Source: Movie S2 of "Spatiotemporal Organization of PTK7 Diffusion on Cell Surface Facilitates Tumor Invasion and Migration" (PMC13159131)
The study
The authors label PTK7, a pseudokinase receptor, on living cells with a small DNA aptamer (Sgc8c) carrying the dye Atto647N. They follow single molecules in several normal and cancer cell lines and compare their motion with cell behaviour.

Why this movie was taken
It illustrates the tracking method. It is the same stream as Movie S1, with computed tracks drawn on top. The cells are PaTu-8988t, a human pancreatic cancer line derived from a liver metastasis, imaged by TIRF at the basal membrane on the coverslip. Grey is Atto647N fluorescence; bright spots are labelled PTK7. Coloured lines are tracks; colours are random and only separate neighbours. The magenta circles are not explained, but probably mark spots detected in that frame. Many tracks are already drawn in the first frame, so line length may not show elapsed time. Single panel, 10 frames per second for 10 s; field 44 × 29 µm (about 0.11 µm per pixel). No clock or scale bar is visible.

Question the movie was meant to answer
How do individual PTK7 molecules move, if at all, on the surface of a living cell?

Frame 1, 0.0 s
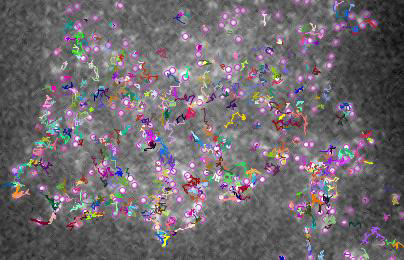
PTK7 sits in the basal plasma membrane of this pancreatic cancer cell, the face pressed against the coverslip. It spans the membrane once, with seven immunoglobulin-like domains outside and a kinase domain inside that lacks normal catalytic activity. From other work, it acts with partners in Wnt and planar cell polarity signalling, so where it travels and what holds it there should shape which partners it meets. Sgc8c-Atto647N binds the outer part, and TIRF lights mainly the membrane near the glass. The experiment asks whether single receptors diffuse freely, stay confined or are immobile.

At this moment PTK7 is spread as many separate spots across the cell's footprint, including its edges and the narrow extensions that probably are protrusions or retraction fibres. The drawn tracks already suggest mixed behaviour: some receptors fold into compact tangles well under a micrometre wide, as expected for confinement, while others wander irregularly over one to two micrometres, as expected for lateral diffusion. Few paths look straight, so directed transport is not obvious. A short track could also reflect bleaching, aptamer release or lost detection, and spots outside the footprint may be neighbouring cell membrane or probe stuck to glass. Motion itself cannot be judged from one frame.

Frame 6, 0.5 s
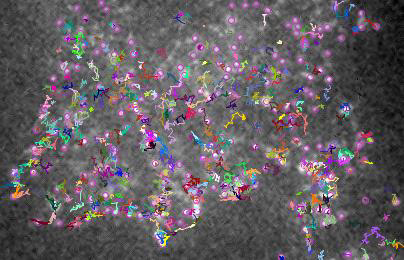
PTK7 shows two behaviours over this half second, while the cell's edge and narrow extensions hold their shape, so the motion belongs to the receptors rather than to a crawling cell. A small minority stay put: fewer than one spot in ten keeps within about 0.15 µm in all six frames, including spots in the upper interior and the left interior. They are probably held by a partner, the cortical actin mesh or an adhesion or endocytic structure. The spot in the isolated tangle on the right flank is looser: it shifts by about half a micrometre without leaving, as expected for a receptor roaming inside a small compartment or patch of membrane.

Most other spots shift by a few tenths of a micrometre between 0.1 s frames, or appear and vanish. Freely diffusing single-pass receptors typically move about that far in that time, so this fits diffusion, but bleaching, blinking or aptamer release would also end a spot.

The drawn paths barely change, and many contain no current spot, so they mostly record molecules from other times.

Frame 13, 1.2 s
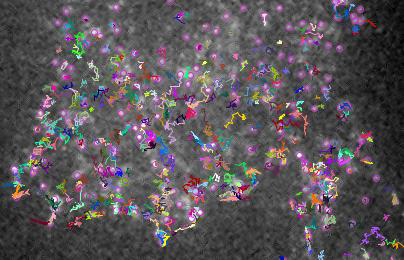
PTK7 keeps its two mobility classes over this longer interval, and the contrast sharpens. One receptor in the upper cell interior stays within about 0.1 µm in every frame, and another farther down, in the lower central interior, stays within about 0.2 µm for the whole 0.7 s. Staying visible that long makes a chance overlap of passing molecules unlikely, so something probably tethers or corrals them, though these frames cannot separate an actin fence from a binding partner.

Near the cell's centre, a spot beside a thin, nearly straight track shifts by somewhat under a micrometre toward the upper cell, with some back-and-forth. A second spot is visible just ahead of it in most of these frames, so these are at least two receptors that come close together; both are lost by 1.2 s. Irregular diffusion explains the approach as well as transport does, and a brief encounter is possible but not shown. Receptors also recur along the lower hooked margin, which hardly moves, suggesting that membrane there stays within TIRF range or retains PTK7.

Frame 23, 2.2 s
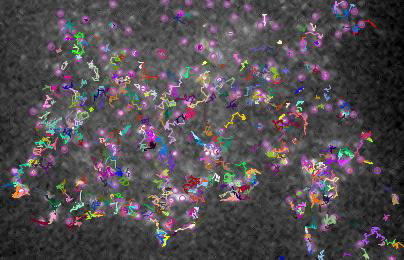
PTK7 continues to split into held and mobile receptors, and the held ones now outlast a second. In the upper interior, a spot inside a compact tangle is still detected at essentially the same place; a stable partner or a small membrane corral could hold it, as could an endocytic pit. In the right-hand interior a new hold begins: at about 1.6 s a spot switches on and then stays within 0.1 µm at steady brightness, as expected for one dye on one anchored receptor. It could be a receptor caught there, a fresh aptamer binding or a dye recovering.

Just inside the lower margin, a crowded group roughly halves in number. A bright object there at 1.4 s breaks into elongated streaks by 1.6 s, and another bright patch forms somewhat under a micrometre inward by 2.2 s. The reshaping is too fast for one object drifting in small steps; several mobile receptors overlapping and separating explain it better.

Elsewhere spots keep turning over. The number detected is about an eighth lower than at the start, so bleaching or loss slightly outpaces replacement by diffusion, dye recovery or new aptamer binding.

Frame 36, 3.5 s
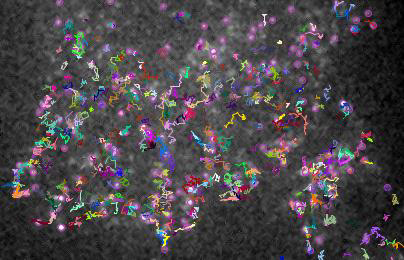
PTK7 appears to pass from the mobile to the held state in this interval. In the upper interior, a receptor wanders irregularly over about 1.5 µm from 2.2 s, then stops at about 3.4 s and keeps one place to 3.5 s. If it is one molecule, this is a diffusing receptor being caught, as a binding partner or small corral in the membrane would do; a probe already stuck to glass would not wander first. Meanwhile the receptor in the right-hand interior stays at almost one position throughout this 1.3 s, when free diffusion would typically carry it about a micrometre. On the cell's right flank, spots also recur inside one compact tangle, which suits retention, although successive visitors are possible.

The bright patch inside the lower margin blurs by 2.4 s, and a bright spot stands about a micrometre away at 2.5 s, so it was not a lasting stationary cluster. The lower protrusion carries at least one receptor in every frame, and from 2.8 s a much dimmer spot also appears just beyond its end, so PTK7 occupies this protrusion and probably reaches its tip.

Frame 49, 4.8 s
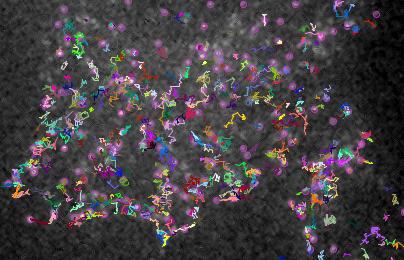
PTK7's held state now looks long-lived and is not confined to one site. The receptor in the right-hand interior has kept its place at steady brightness since about 1.6 s, a hold of more than 3 s. The one caught in the upper interior also stays where it stopped. Two more spots, one toward the right flank and one lower in the right interior, stay within a few tenths of a micrometre for most or all of this interval. A stable partner or a tight membrane corral probably holds them.

In the left interior, a held spot becomes about twice as bright near 4.6 s without moving, and stays so. A second labelled receptor has probably joined the first at one site, or a second aptamer has bound there. This makes it look like a retention site that can hold more than one PTK7.

Between these sites the mobile receptors keep turning over: two spots appear at 4.8 s in a previously sparse patch. The dim spot beyond the lower protrusion's end flickers in and out of detection but is still faintly present at 4.8 s, so PTK7 probably lingers there rather than leaving.

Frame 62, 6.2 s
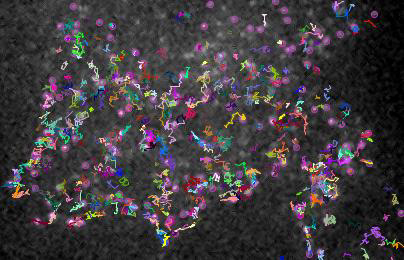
PTK7's held state now looks persistent at some sites and finite at others. The receptor in the right-hand interior is still detected at the same place through 6.2 s at unchanged brightness, so if it has been one molecule throughout, its hold has lasted about 4.5 s. The one nearer the right flank also stays put, as does the receptor caught in the upper interior. Holds this long fit a stable partner or a tight corral better than a brief encounter, though probe stuck to the glass is still possible for those not seen arriving.

The third held receptor, lower in the interior, is last clearly detected near 5.3 s. It is not seen moving off, so bleaching or aptamer loss could explain this as well as release from a tether.

Mobile receptors keep turning over. The pair that appeared in the sparse patch at 4.8 s is gone by 5.1 s. A bright patch at the upper right margin fades after about 5.5 s, perhaps several receptors dispersing or leaving the TIRF field. Meanwhile, one spot recurs inside a compact tangle from 5.5 to 6.2 s, consistent with another confined receptor.

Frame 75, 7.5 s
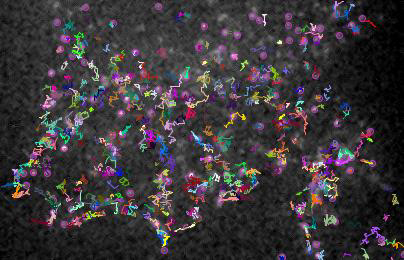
PTK7 still splits into held and mobile receptors, and the long holds persist. The right-hand interior receptor is detected at essentially one place through 7.5 s, so if it is one molecule, it has been held for nearly 6 s. The receptor in a small tangle nearer the right flank also stays within its tangle throughout, as expected for a stable anchor or tight corral.

Other receptors are less tightly held. Toward the right margin, a spot recurs within roughly a micrometre, shifting without net escape, as expected for loose confinement. In the central interior, a spot can be followed in every frame along an irregular track: it lingers at one end until about 6.8 s, then works its way roughly a micrometre back by 7.5 s. This is probably one slowly wandering receptor.

Along the thin extension at the cell's lower left corner, a spot moves about 1.2 µm toward the cell body. Such a narrow strip of membrane leaves a receptor little room to move sideways, so diffusion there can look straight without any motor. On the lower protrusion, receptors are present throughout, and the dim spot beyond its end is still detected intermittently.

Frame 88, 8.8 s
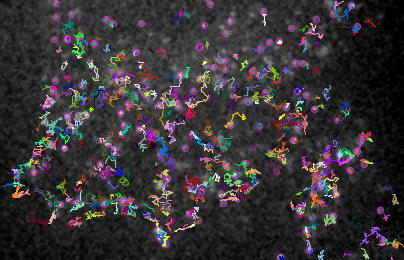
PTK7's held state proves durable: the right-hand interior receptor is detected at essentially one place throughout, so if it is one molecule, its hold has now lasted more than 7 s. Two receptors nearer the right flank also stay within a few tenths of a micrometre for most or all of this interval. These holds again favour a stable anchor or tight corral.

A different fate appears near the upper right margin. A bright spot emerges there by about 7.9 s, changes shape from frame to frame but keeps its place until 8.6 s, then broadens and is only a faint haze by 8.8 s. Because it blurs rather than switching off in one step, simple bleaching of a single dye is less likely. A small group of receptors may be dispersing, or the membrane or a vesicle may be moving away from the glass.

The lower protrusion brightens: by 8.6 to 8.8 s two to three bright spots stand in a row along it, more than it carried a second or two earlier. The protrusion is therefore gathering labelled PTK7 at this moment, by diffusion from the cell body or by coming closer to the glass.

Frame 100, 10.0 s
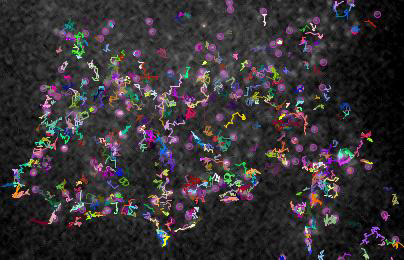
One of PTK7's long holds ends here, but not the longest. The right-hand interior receptor is still in place at 9.3 s and gone from 9.4 s onward, after about 7.7 s. It vanishes in one step from steady brightness without drifting away, as a single dye does when it bleaches or its aptamer leaves, so the receptor itself may still be held. The receptor in the small tangle nearer the right flank dims near 9.3 s and is lost at about 9.8 s. At least five other sites, in the upper, left and right parts of the cell, stay occupied to the end within about 0.1 µm, as does the receptor caught in the upper interior.

Around these sites, mobile receptors still turn over, and the lower protrusion remains occupied. The cell's footprint has barely moved in 10 s.

Overall, the movie supports a PTK7 population that is mostly mobile and partly confined, with no clear sustained directed transport. It does not reveal what confines the held receptors: actin fences, binding partners and endocytic structures all remain possible. Stuck probe is not excluded, but the bare glass beside the cell carries almost no spots.

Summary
PTK7 is a single-pass pseudokinase receptor in the basal membrane of this pancreatic cancer cell. How freely it moves there should affect which partners it meets. From 0.0 s, labelled receptors lie across the footprint, its margins and its narrow extensions, and the cell outline barely moves in 10 s. Most receptors are mobile: they shift a few tenths of a micrometre per 0.1 s frame and are usually lost within about a second, through movement, blinking, bleaching or aptamer loss.

A minority stay put. At least five sites hold a spot within about 0.1 µm for all 10 s. One receptor in the right-hand interior was held from about 1.6 to 9.3 s at steady brightness, appearing and vanishing in single steps, as one dye would. In the upper interior, a wandering receptor stopped at about 3.4 s and stayed to the end. A held spot in the left interior doubled in brightness near 4.6 s. Detected spots fall by about a third over the movie, and fluorescence also fades, probably because bleaching outpaces replacement, so this need not mean receptor loss.

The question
Individual PTK7 molecules move in at least two ways. Most wander irregularly over one to two micrometres, with a diffusion coefficient of roughly 0.1 to 0.2 µm² per second, similar to another receptor, MET, at rest (mean 0.13; PMC5586345). Fewer than about one in ten of those followed for a second are held within about 0.15 µm. I saw no clear sustained directed transport; on the thin lower left extension a spot ran outward before 4.8 s and inward afterwards, which fits diffusion along a narrow strip. The movie answers the question well for the existence of the two states. The exact fractions depend on how crowded spots are linked, and one apparent capture at 3.4 s is thin evidence for switching. Stuck probe is not excluded, but the bare glass is nearly free of spots and the captured receptor wandered first.

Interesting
Fixed sites occupied for up to 10 s, several at a steady brightness like that of one dye. Single receptors anchored for many seconds are likely, and the brightness doubling at 4.6 s suggests that some sites take a second receptor. I am fairly confident of the holding, less of the second arrival. Compare a scrambled aptamer and PTK7-knockout cells, and repeat after mild actin disruption.

A diffusing receptor that stops and stays (about 3.4 s). This could be binding to a partner or entry into a corral. Confidence is moderate, because neighbouring spots could be confused. Track at lower labelling density with a second label on ROR2, which binds PTK7 (PMC4683276), or on clathrin.

The lower protrusion carries PTK7 in every frame and brightens at about 8.3 to 8.8 s, with a dim spot beyond its end from about 2.8 to 8 s. PTK7 may be retained in protrusions, or the membrane may simply lie close to the glass. I am sure of the occupancy, not of its function. Compare dwell times in protrusion and interior alongside membrane and adhesion markers.

